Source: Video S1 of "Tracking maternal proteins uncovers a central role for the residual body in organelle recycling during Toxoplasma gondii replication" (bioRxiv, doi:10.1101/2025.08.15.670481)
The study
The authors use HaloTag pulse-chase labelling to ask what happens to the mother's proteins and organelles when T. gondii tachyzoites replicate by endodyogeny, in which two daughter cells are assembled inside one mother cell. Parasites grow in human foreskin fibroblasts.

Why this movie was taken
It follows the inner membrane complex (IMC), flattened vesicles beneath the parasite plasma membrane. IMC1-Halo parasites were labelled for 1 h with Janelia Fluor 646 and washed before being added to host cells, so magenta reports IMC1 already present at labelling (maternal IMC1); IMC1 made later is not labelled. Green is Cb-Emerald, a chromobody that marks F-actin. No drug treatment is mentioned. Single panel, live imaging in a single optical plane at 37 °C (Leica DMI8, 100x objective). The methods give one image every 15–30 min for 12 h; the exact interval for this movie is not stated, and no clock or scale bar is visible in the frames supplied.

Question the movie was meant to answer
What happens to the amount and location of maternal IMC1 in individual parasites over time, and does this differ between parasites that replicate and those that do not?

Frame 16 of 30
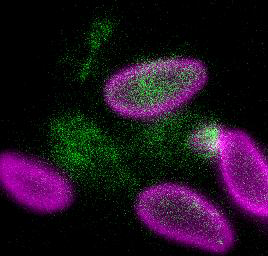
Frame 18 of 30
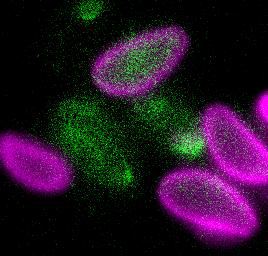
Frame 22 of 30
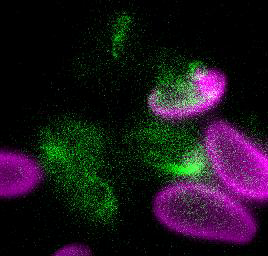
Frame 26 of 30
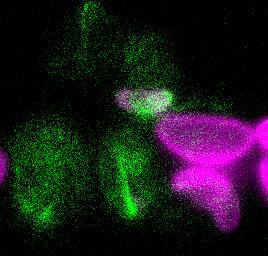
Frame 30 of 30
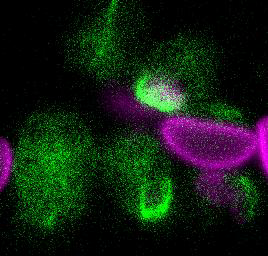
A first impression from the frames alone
F-actin changes from strand to patch to hollow ring, then collapses to a long strand. Seen: a chromobody strand (16-17) gives way to a rounded patch (18), then a ring with a dark core (19-20). The ring narrows into an ellipse (21) and then a narrow, nearly closed profile (22), followed by a single strand (23-30). The intermediate shapes look like flattening of a hollow body. No IMC1 is detectable inside. Inference: an actin-coated residual compartment may empty and collapse between progeny, or a curved actin sheet may be turning edge-on.

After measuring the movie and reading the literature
Actin at parasite leftover body: ring, then strand
In one vacuole, an actin ring at the presumed leftover body between newly divided Toxoplasma parasites gave way within a frame to a strand; actin collapsing into rings and then spreading out again was already described in 2017.

When a Toxoplasma mother makes two daughters, leftover maternal material stays behind them as a residual body, rich in F-actin. At the top of this movie a chromobody-labelled structure changes from ring to strand. Whether a hollow compartment collapses cannot be decided here: that needs 3D imaging and a membrane marker.

The ring is real but rare. A search of frames 3-30 found a complete bright rim only here, in frames 20 and 21; that is 1 of 4 actin-rich sites. The rim is about twice as bright as its core and 22 x 19, then 24 x 18 pixels across. In frame 22 it is a narrow profile (aspect ratio 2.6), which lengthens from 48 to 66 pixels by frame 25. Red signal is no more than bleed-through. The earlier part is weaker: the 'patch' in frame 18 and ring in frame 19 are cut off by the image edge, so strand-patch-ring is not established.

Is it a collapse? A ring flattened at constant perimeter would appear about 42 pixels long after blur; frame 22 measures 44-48, but later frames exceed this (inference). A rigid disc turning edge-on is disfavoured, because the strand is longer than the ring is wide. A tube or sheet seen from two directions remains possible: the surrounding daughter signal is weakest in the ring phase and rises later, so the plane through the vacuole changes. Against tilt alone, that signal barely changes across the 21-22 switch, and vacuoles in S2 and S3 mostly turn in plane. In the middle vacuole the order differs: strand or spot first, an open loop afterwards. One-way emptying is not supported.

The other opened movies carry no actin marker, so repetition there is not testable. A second field, Fig S7A, shows a small actin ring at 02:15 and a spot 15 minutes later; the text I searched does not mention it. Figures 5, 6, 7 and 9 show no such sequence.

The phenomenon is in print. Periz and colleagues (2017) reported chromobody actin 'collapsing into rings during daughter cell emergence before reforming', with an actin ring at the residual body. What is left is later timing and a ring-then-strand view in one vacuole.

Most likely (about 55%) this is known residual-body actin reorganisation; a view change alone about 35%; emptying and collapse about 8%. Residual-body identity and mechanism are inferred. The result is ordinary and scores low.

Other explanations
1. Viewing-plane change: an elongated tube or sheet seen end-on as a ring and side-on as a strand; about 35%. For: diffuse signal around the object, relative to another vacuole, is 0.15 in frames 16-17, 0.06-0.09 in 18-21 and 0.21 in 29-30, so the plane changes. Against: the 21-22 switch occurs with no halo change (0.09 to 0.08); two-cell vacuoles in S2 and S3 show mainly in-plane turning, judged by eye. A rigid circular ring or disc is disfavoured: it cannot look longer than its face-on width (31-38 px outer), yet strands reach 44-66 px. 
2. Emptying and one-way collapse of an actin-coated compartment; about 8%. For: near-conserved perimeter at frame 22. Against: no cargo or volume marker, later lengthening, opposite order at the middle site; summed green fluctuates (38, 52, 33, 49, 39, 55 thousand, frames 20-25) without trend. 
3. Unrelated vesicle entering the plane, or artefact; about 2%. Against: position and brightness continue from frame to frame, unsaturated, unique in the full search.

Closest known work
PMC5375643 (Periz 2017 eLife; text passages read; its figures and Video 8 not viewed): nearest. Cb-Halo every 30 min for 20 h; the network retreats to the residual body, 'collapsing into rings during daughter cell emergence before reforming', and the model keeps 'the actin ring' at the residual body. Same: chromobody, rings, reversibility, place. Left as new: only the later timing and a single-vacuole ring-then-strand view, n = 1. 
PMC6744512 (Periz 2019; passages read): circular flow and self-association of actin bundles in the residual body; no hollow-ring collapse in passages read. 
PMC6372287 (Tosetti 2019; passages read): FRM3 makes residual-body F-actin; no ring shape changes in passages read. 
PMC4134349 (Ouologuem and Roos 2014; passages read): maternal GAP40 leaves the residual body during maturation; no actin. 
PMC5477499 (Frenal 2017; passages read): MyoI at the residual body, MyoJ ring at the basal pole, a different structure. 
PMC6785269 (CAP, 2019; passages read): loss of CAP alters the residual body; no ring dynamics in passages read.

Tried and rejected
Summed actin signal: fluctuates without trend, does not separate collapse from rotation. Moment-based axes: overstate rod length, replaced by Feret lengths. Random-position ring score: its maximum overlapped the ring, so replaced by an exhaustive closed-rim search, which also showed that the middle-site loop is not closed. Hidden IMC1: none above bleed-through ratio. First mask script failed and was rewritten. S2 and S3 as tilt controls: no actin marker, mainly in-plane turning. Physical size not stated because the movie has no scale bar.

